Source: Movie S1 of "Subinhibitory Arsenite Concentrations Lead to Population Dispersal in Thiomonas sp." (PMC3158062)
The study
The authors grow biofilms of this strain, isolated from arsenic-rich acid mine drainage water at Carnoulès (France), under stagnant conditions at 30°C in polystyrene dishes, with medium renewed daily. They compare biofilms without arsenite and with subinhibitory As(III) (1.33 or 2.67 mM; minimum inhibitory concentration 10 mM), using confocal microscopy and fluorescent stains.

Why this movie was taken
It is a time-lapse of part of one 72 h-old biofilm structure grown with 2.67 mM As(III), made to look at cell behaviour in the biofilm rather than only its fixed architecture. The strain is not genetically modified. Green is SYTO9, a membrane-permeable nucleic acid dye used here to label all cells; it does not separate live from dead cells. Single panel, 63x oil objective; 32 confocal images 1.63 s apart, about 50 s in total. No clock is printed. Scale bar 10 µm (lower left).

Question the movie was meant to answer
Over tens of seconds, do cells in different parts of an arsenite-exposed biofilm structure keep or change their positions, and where?

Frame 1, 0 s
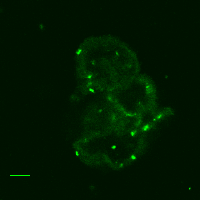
The system is a mature, three-day biofilm of Thiomonas sp. CB2, a rod-shaped bacterium from arsenic-rich mine drainage. In biofilms generally, cells are held by a self-made matrix of polysaccharide, protein and often extracellular DNA, and some later switch from attached to swimming life and leave. Arsenite is toxic because it binds protein thiols; Thiomonas strains commonly oxidise it to less toxic arsenate and pump arsenic out. At 2.67 mM, well below the inhibitory concentration, cells can still grow but may reorganise their community. The movie asks which cells stay fixed and which move over 50 s.

At this moment the structure, roughly 50 by 65 µm, is a set of rounded lobes whose faintly SYTO9-stained walls enclose poorly stained cavities. Bright, micrometre-sized bodies, probably single cells or small groups, sit mostly along the walls, while one lies isolated within the lower cavity and a few lie outside the structure. The diffuse wall staining could be matrix-associated DNA, dye held in the matrix, or out-of-focus cells. The cavities are probably fluid-filled, but matrix that binds no SYTO9 would look equally dark. A single optical section cannot show whether the isolated cell is swimming or tethered, and SYTO9 does not report viability.

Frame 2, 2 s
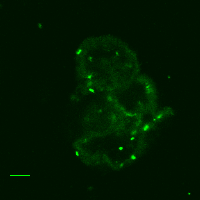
Cells in the cavities are free to move while those in the walls stay held, so the two compartments already differ mechanically. The isolated cell in the lower cavity shifts about 3.5 µm in 1.6 s, which argues against a tight tether and for a fluid, or at least very loose, interior. At that cavity's upper margin, a bright cell now lies about 2.7 µm further into the lumen, leaving a dimmer body at the wall. It was probably resting against the wall rather than embedded. A dim cell in the upper lobe also moves about 2.5 µm.

The brightest wall cells and the walls themselves keep their positions, probably gripped by matrix, which rules out stage drift. The mobile cells, including those outside, go in different directions, so a single uniform current is unlikely. About 2 µm/s is slow for flagellar swimming, and one interval cannot separate weak swimming from Brownian motion or local eddies.

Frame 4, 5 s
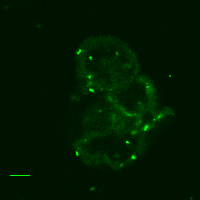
The cells in the lower cavity keep wandering independently, which supports a fluid, probably watery lumen. The cell that had come off the upper margin goes about 2.3 µm further inward, then only about 1 µm, turning its long axis as it goes; this strengthens the view that it was resting on the wall rather than embedded. Its neighbour moves away from it toward the cavity floor, by about 1.7 and then 2.6 µm, and fades to a faint blur, most likely leaving the optical section rather than lysing or losing stain.

In the upper lobe, a cell near the left wall dims and then brightens almost in place, so it is probably moving vertically. Steps of about 1–3 µm per interval, with turning, are roughly what Brownian motion gives a micrometre-sized cell in water. Cells outside the structure jitter similarly, so swimming is not needed, though weak motility remains possible. Bright wall cells stay put, still apparently held by matrix.

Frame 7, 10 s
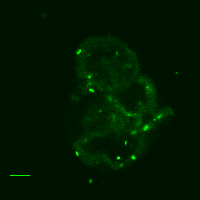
The lower cavity keeps its cells loose but contained, and one of them returns to focus. The cell that faded near the floor becomes a blur close to the wall, then a bright cell about 2.6 µm back into the lumen at almost the same spot. If it is the same cell, as is likely, it moved vertically and was neither lysed nor unstained. Its companion turns and takes steps of about 2, 1.7 and 0.3 µm, yet ends less than 1 µm from where it began. Such backtracking fits Brownian motion better than directed swimming.

In the upper lobe, the cell near the left wall shifts about and nearly disappears, probably also out of the section. Another interior cell in that lobe stays put, so not every cell away from the rim is free; it may be attached to weakly stained matrix or a wall just out of focus. Cells outside also keep moving, one about 4 µm toward the structure, too short a run to show attraction. The wall cells remain fixed.

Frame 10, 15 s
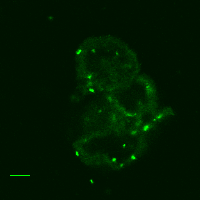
The lumens continue to let cells tumble and translate freely while the walls hold theirs, and none of the tracked cells crosses from one state to the other. In the lower cavity, the upper cell goes about 3.4 µm, mostly along the lumen and only partly toward the floor, 1.4 µm further down, then about 3.1 µm back. It rotates throughout and ends shorter, probably tipped toward end-on. Its companion moves under 1 µm per step, then about 2 µm the opposite way, so shared flow is unlikely. Reversal still favours diffusion. A rod about 2 µm long in water should average roughly 1.5 µm per interval, and a step of 3.4 µm should occur only about once in 30–200 intervals, so brief active swimming remains possible.

In the upper lobe, the cell that had nearly vanished by the left wall brightens about 3 µm away, inside the cavity. This supports refocusing and suggests that this lumen is also fluid. The other interior cell there stays fixed, still apparently attached. Cells outside also drift in and out of focus, probably planktonic.

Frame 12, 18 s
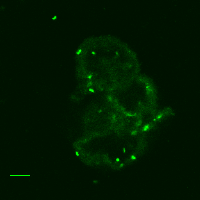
The lower lumen still lets its two cells move and reorient independently, with no sign that either is being captured by the wall. The upper cell goes about 1.8 and then 0.6 µm toward the floor and lengthens into a thin rod, which supports the earlier reading that it had tipped toward end-on. Its companion, still round, slides along near the floor by about 1 µm per step, so even close to the wall it is not held. These steps are within the Brownian range and do not add to the case for swimming.

That companion and two cells outside all shift about 1.9 µm the same way over the interval. This may be chance or a weak drift, but the other lumen cell does not share it.

In the upper lobe, the mobile cell sharpens and shifts about 1 µm, while its interior neighbour remains fixed. Outside, one cell brightens as another blurs, probably through opposite focal movements. Wall cells stay put.

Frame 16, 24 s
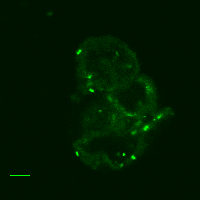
The lower lumen keeps mixing its two free cells without releasing or capturing either. The rod-like cell goes about 2 µm one way, 2.2 µm back, then sideways and 2.7 µm toward the floor, changing apparent length as it turns. Its companion touches down near the floor, then rises about 2.3 and 2.5 µm and fades, probably leaving the section; brief contact with the wall is therefore not enough for attachment. These reversals fit diffusion, and the differing paths of the free cells weaken the earlier suggestion of a shared drift.

In the upper lobe, the mobile cell heads inward, dims and disappears, probably out of focus, while its neighbour stays fixed. A small bright body appears in the pocket beside the stalk-like extension, perhaps a mobile cell there too, though it is seen only once. Outside, one cell approaches the lower wall by about 4.4 µm before vanishing; attachment cannot be shown. Wall cells hold position.

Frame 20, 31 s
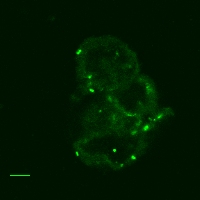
The small pocket beside the stalk-like extension also holds a free cell, so the single sighting in the last note is now confirmed as movement. This cell shifts under 1 µm, then takes three steps of about 2.3–2.7 µm back and forth, appearing as a short rod, a round spot and a tilted rod as it turns. A body under 3 µm away in the adjoining wall never moves, so the switch from fluid to holding matrix is abrupt.

In the lower lumen, the sharp rod-like cell vanishes within one interval, probably out of the section. One blur remains about 3 µm from where its dim companion was; it fades further, then turns bright and compact while shifting 1 µm or less per step. This is probably the companion refocusing by vertical movement, though the two cells could have been exchanged. Neither cell's path requires swimming.

The upper lobe's lost cell does not clearly return. Wall cells and the interior attached cells keep their positions.

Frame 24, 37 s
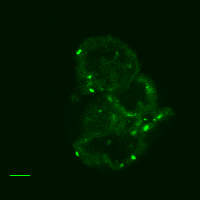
The lower lumen carries a free cell right up to the matrix wall, and that site is empty again one interval later. The bright, compact cell moves about 3.6 and then 3.3 µm toward the floor, ending beside a dim body that stays fixed. At the next interval a dimmer cell appears about 8 µm away in mid-lumen, then shifts about 2.7 µm further from the floor as it blurs.

If that is the same cell, the wall failed to hold it, and about 5 µm/s is too fast for diffusion and implies a swimming burst. However, this cavity held two free cells earlier, so one may have left the section as the other entered; in that case the fate of the cell at the wall is unknown. The two long steps toward the floor, each more than twice the Brownian average, modestly strengthen the case for weak motility here.

The pocket cell stays within 1 µm while turning and dimming, then moves about 2 µm away from the fixed body in the wall. The wall cells and attached interior cells hold position, and no loose cell reappears clearly in the upper lobe.

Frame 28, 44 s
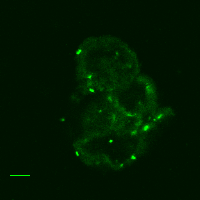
The lower lumen keeps its free cell suspended well away from any wall, and the cell now moves as diffusion would predict. The mid-lumen blur sharpens almost in place into a bright, compact cell, then moves about 2.6, 0.4 and 2.3 µm, the last step nearly reversing the first, and ends only about 1 µm from where it started. It has therefore risen or sunk into the section. No fast run recurs, which makes the possible swimming burst in the last note less convincing; a swap between two cells remains the simpler explanation, though only one is in focus now.

The pocket cell steps out and back by about 1 µm, vanishes, then probably returns as a dim body about 2 µm nearer the fixed wall cell.

Outside, a cell comes into focus and drifts about 5 µm in three similarly directed steps. That could be chance, weak swimming or local flow, but the lumen cell does not share it. Wall cells and attached interior cells stay held.

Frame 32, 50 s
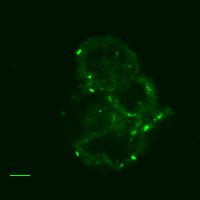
The lower lumen's free cell moves toward the upper margin, and cells there still come and go without visible capture. The lumen cell goes about 4 µm toward that margin while dimming, then is lost from mid-lumen. At the next interval a faint body appears about 6 µm further along nearly the same course, beside a fixed wall cell. It brightens within 1 µm of that spot, then disappears as a dim body shows about 3.8 µm away, back in the lumen.

If one cell made both steps toward the margin, it covered about 10 µm in 3.3 s on a nearly straight path, too far for diffusion; that would mean swimming to the wall and leaving again. A second cell coming into focus could look the same, so the link is not firm.

The pocket cell shifts 1 µm or less per step, brightens and vanishes, probably by vertical movement. The outside cell abandons its earlier course, moving sideways for two steps and then doubling back and blurring, so a steady flow is unlikely.

Wall and attached interior cells hold position, consistent with a gripping matrix around fluid cavities. The loose cells could be a pre-dispersal population, but no escape is seen, and without an arsenite-free movie this behaviour cannot be attributed to arsenite.

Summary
This three-day Thiomonas biofilm works as two mechanical compartments. Its walls hold cells in place, probably in a matrix, while at least three spaces enclosed in this section let cells move. From 0 to 50 s the lobes and their brightest wall cells kept their positions to within about 0.2 µm, as did a few interior cells that are probably attached to weakly stained matrix. In the lower cavity, a cell moved off the upper margin at 2 s, and two cells then wandered, turned and backtracked independently until about 24 s. Later the cells there faded and reappeared, so their identities are less certain. The upper lobe's mobile cell refocused by 15–18 s and was lost by 23 s. A pocket beside the stalk-like extension showed a moving cell from 24 s until about 49 s, with brief losses of focus. Most steps fit Brownian motion in a watery fluid, and fading is best explained by vertical movement. Two sequences, at 34–36 s and 44–47 s, would need swimming if each was made by one cell. Cells near the lower cavity's floor at 20 and 34 s, and at its upper margin at 47–49 s, showed no lasting capture in this section. No escape was seen.

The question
Cells did both, depending on location. Wall cells and some interior cells kept their positions, as comparing 0 and 50 s shows. Cells inside the lower cavity, the upper lobe and the small pocket changed position, as did cells outside; 0, 10 and 18 s show this for the lower cavity and upper lobe, and the 24–31 s frames for the pocket. The fixed walls rule out stage drift. The movie therefore answers where movement occurs clearly for this one optical section. It only partly answers how cells move, because steps are sampled every 1.63 s and cells leave focus. Without an unexposed movie, it cannot show that arsenite causes the behaviour.

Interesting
1. The pocket cell moved within 3 µm of a fixed wall cell, and a lower-cavity cell reached the floor without being held. The inner wall surface may be a sharp gel boundary that is poorly adhesive, or cavity cells may have lost adhesins. The sharp boundary is fairly sure; the causes are guesses. Tracking inert beads in walls and cavities, alongside matrix stains, would test this.

2. The walls stain diffusely with SYTO9 but show few distinct cells. Extracellular DNA, perhaps from lysed cells, could contribute, although blurred cells could look the same. Confidence is low, and a later study of CB2 and two related strains reported no success in detecting matrix DNA with another dye (PMC5481541). DNase treatment, a membrane-impermeant DNA dye and higher-resolution stacks would help.

3. Steps in the lower cavity average about 1.9 µm per interval, against about 1.5 µm in the upper lobe and outside and roughly 1.5 µm expected from diffusion. A few reach 3.4–4 µm, and apparent jumps of about 8 µm (34–36 s) and 6 µm (46–47 s) are too long for diffusion if one cell made them. Weak or intermittent swimming within that cavity is therefore possible and could precede dispersal. Confidence is low, since cells may have been swapped. In other work CB2 made a flagellum but did not spread in soft agar with or without arsenite, while some of its chemotaxis genes were induced by arsenite in 72 h biofilms (PMC5481541). Faster three-dimensional tracking, compared with fixed or energy-depleted cells, would separate swimming from diffusion, and longer movies could reveal escape.

